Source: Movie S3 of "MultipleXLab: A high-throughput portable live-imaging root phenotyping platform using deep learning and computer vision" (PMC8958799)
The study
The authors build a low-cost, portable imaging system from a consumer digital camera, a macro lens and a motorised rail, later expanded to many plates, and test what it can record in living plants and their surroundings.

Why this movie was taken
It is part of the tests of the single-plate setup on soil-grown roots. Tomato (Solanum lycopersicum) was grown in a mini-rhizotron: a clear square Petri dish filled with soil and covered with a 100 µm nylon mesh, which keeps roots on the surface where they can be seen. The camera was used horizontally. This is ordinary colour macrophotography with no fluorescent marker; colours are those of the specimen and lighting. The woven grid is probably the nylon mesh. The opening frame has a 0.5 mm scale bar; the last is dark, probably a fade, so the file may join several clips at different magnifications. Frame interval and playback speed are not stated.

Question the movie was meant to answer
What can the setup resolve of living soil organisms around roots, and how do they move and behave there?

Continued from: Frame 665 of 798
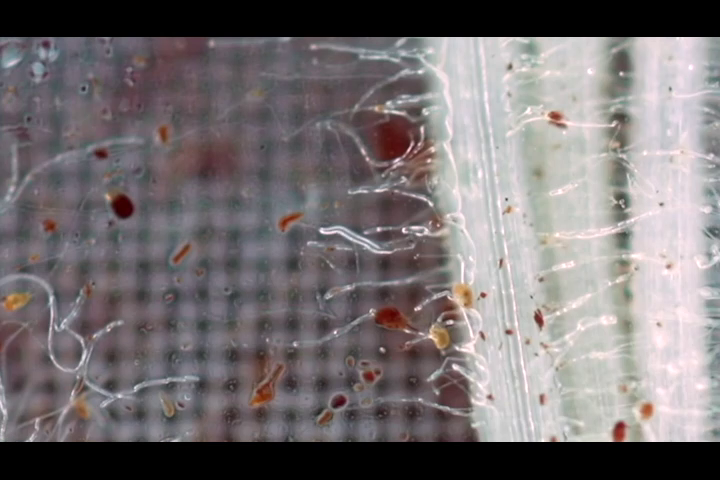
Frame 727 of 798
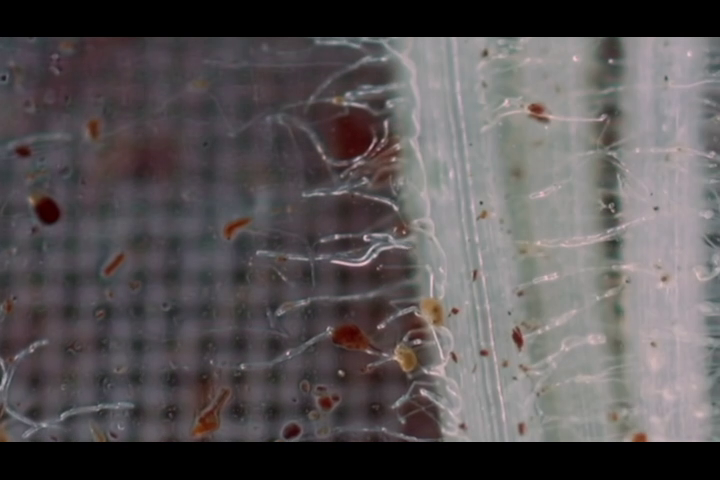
A small worm, probably a nematode, is wriggling through the root hairs toward the root, advancing about two-thirds of a body length against its fixed neighbours. It is the thick, glossy, wavy body among the hairs, and it alone changes shape, so it is neither a hair nor debris. The wave first straightens, then the body bends into a hook and a shallow curve, and ends with an S-like kink, its front reaching the hairs beside the epidermis. Most of the advance comes in the first half, with slower progress once the front is among the hairs close to the root. The rear largely follows where the front has been.

The earlier nematode bent in open film with little progress. Here the hairs and thinner water films probably give body waves something to push against, though a tangle of hairs may also slow them. Bacteria near the root could attract it, but no feeding is visible.

The hairs, the branched thread and the brown and amber bodies keep their arrangement, so they show no growth, and nothing here supports active mites.

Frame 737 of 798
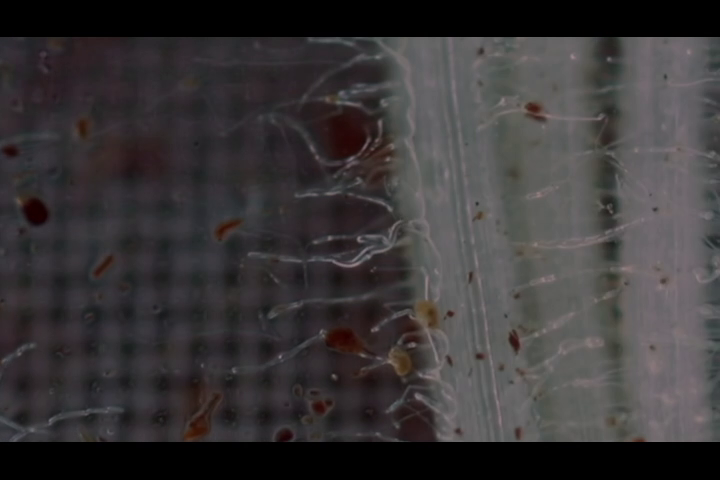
The nematode is still working among the root hairs. Its trunk keeps roughly the same place, while the end nearer the root changes direction. At first that end lies in a low kink pointing toward the root; it soon swings up along the root's edge and finishes in a tight bend beside a looped hair at the epidermis. The bright arc of the body farther from the root hardly moves against the neighbouring hairs, so this is mainly local bending, with little further advance.

If this is the head, as its approach to the root suggests, the worm is probably probing for a way around the hairs or along the root surface. Lengthwise muscles contracting on one side would produce such a turn while the hairs hold the rest of the body. No stylet, penetration or feeding is resolved.

The tomato hairs and brown bodies keep their arrangement; the hairs' loss of brightness reflects a fade of the whole scene, not collapse or drying.

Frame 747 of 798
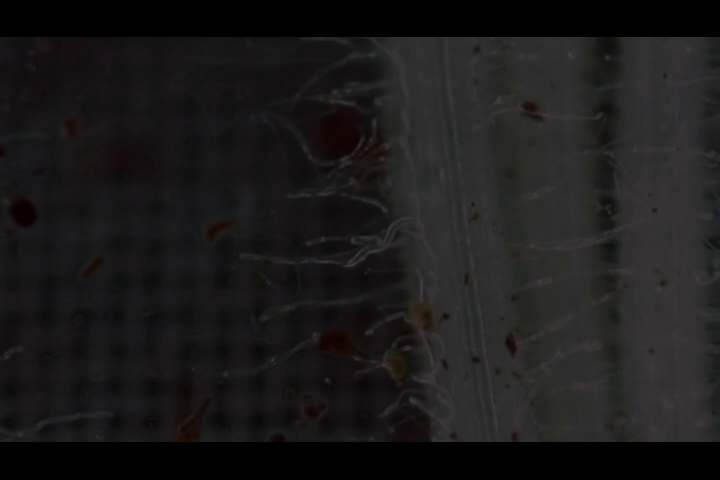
The nematode is sliding forward along its own track, and its front now reaches over the edge of the root. The end nearest the root, which had stopped at the epidermis, extends in an arch onto the root's face. Over the same frames the rear end, which had barely moved, is drawn up through the hairs, so the arc there shortens while the stretch between keeps its place and shape. Front and rear each gain about a sixth of a body length, which means the whole body is threading along one path between the hairs. Lengthwise muscles on opposite faces, contracting in turn, would press the bends against the hairs and push the body on; the hairs here act as footholds more than as barriers.

The tip is too faint against the bright root to show whether it is exploring the surface, and no stylet, feeding or entry into the root is resolved.

The tomato hairs and the brown and amber bodies keep their arrangement apart from the slow enlargement of the view, so they show no growth or independent movement. The deepening darkness is the clip's fade, not a response of the tissue.

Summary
Living tomato roots, root hairs and decaying tissue provide food, moisture and physical footholds for small soil animals. Only frame numbers are available, and cuts separate the scenes.

A probable fly larva probed with its head (frames 25–59) and reappeared about 1.7 mm further on after a probable time gap (61). Anchored there, it probably expelled a faecal piece (131–137), then made at least six evenly spaced head strokes against a soil aggregate, ten to twelve frames apart (189–247). A small animal curled, uncurled and finally stretched out from behind a root that bore a lateral branch (249–361). A slender worm, probably a potworm, reversed, stretched by about 30% and crawled one body length (367–453). Similar worms slid past one another at a browned root end (455–539). A probable nematode bent repeatedly in open water film with little progress (541–663). Another advanced about two-thirds of a body length through root hairs (665–727), swung its front along the root (727–737), then slid forward over the root's edge (737–747). The roots and hairs showed no measurable growth; their apparent enlargement matched that of each scene.

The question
The movie answers partly. It clearly resolves whole invertebrates, the larva's gut contents and dark head end (25, 247), single root hairs (541–747) and even a faint, transparent worm thinner than a mesh repeat (541–663). It also shows distinct behaviours: rhythmic head strokes (189–247), probable defecation (131–137), crawling by a stretchable body (367–453), crowding (455–539), and bending with or without progress (541–747). It does not resolve mouthparts, segmental bristles or swallowing, so species and feeding stay uncertain, as does whether any animal harms the root. Bacteria cannot be seen, and fungal threads are only suspected. Real speeds and stroke or bending rates cannot be measured without the frame interval, and the scale bar covers only the opening clip.

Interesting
1. Worms crowded at a browned root end, perhaps beside a shed seed coat (455–539), but none gathered on the firm roots shown. Decay may attract them, or they may cause it; water film could also trap them. The crowding is clear, but its cause is a guess. Offer worms healthy, wounded and killed roots and empty seed coats at equal wetness, and film before browning begins.

2. One nematode bent without progress in open film (541–663), whereas another threaded forward among hairs (665–747). Root hairs may provide grip, although their tangle may also slow travel, as in the middle of that run (700–737). Confidence is low to moderate: two animals, perhaps different species. Track many worms on hairy and hairless tomato roots, or among artificial pillars, while varying film depth.

3. Glassy rims swept along the larva tailward before it crawled (25–43), ending with a brief pucker of the trunk (43–47), and headward while it stayed anchored (163–207). They could mark muscle waves pushing a water film, or a tiny transparent worm on or in the larva. The movement is fairly sure, its cause uncertain. Film larvae at higher magnification, wet and blotted dry, and check their skin and body cavity for nematodes.

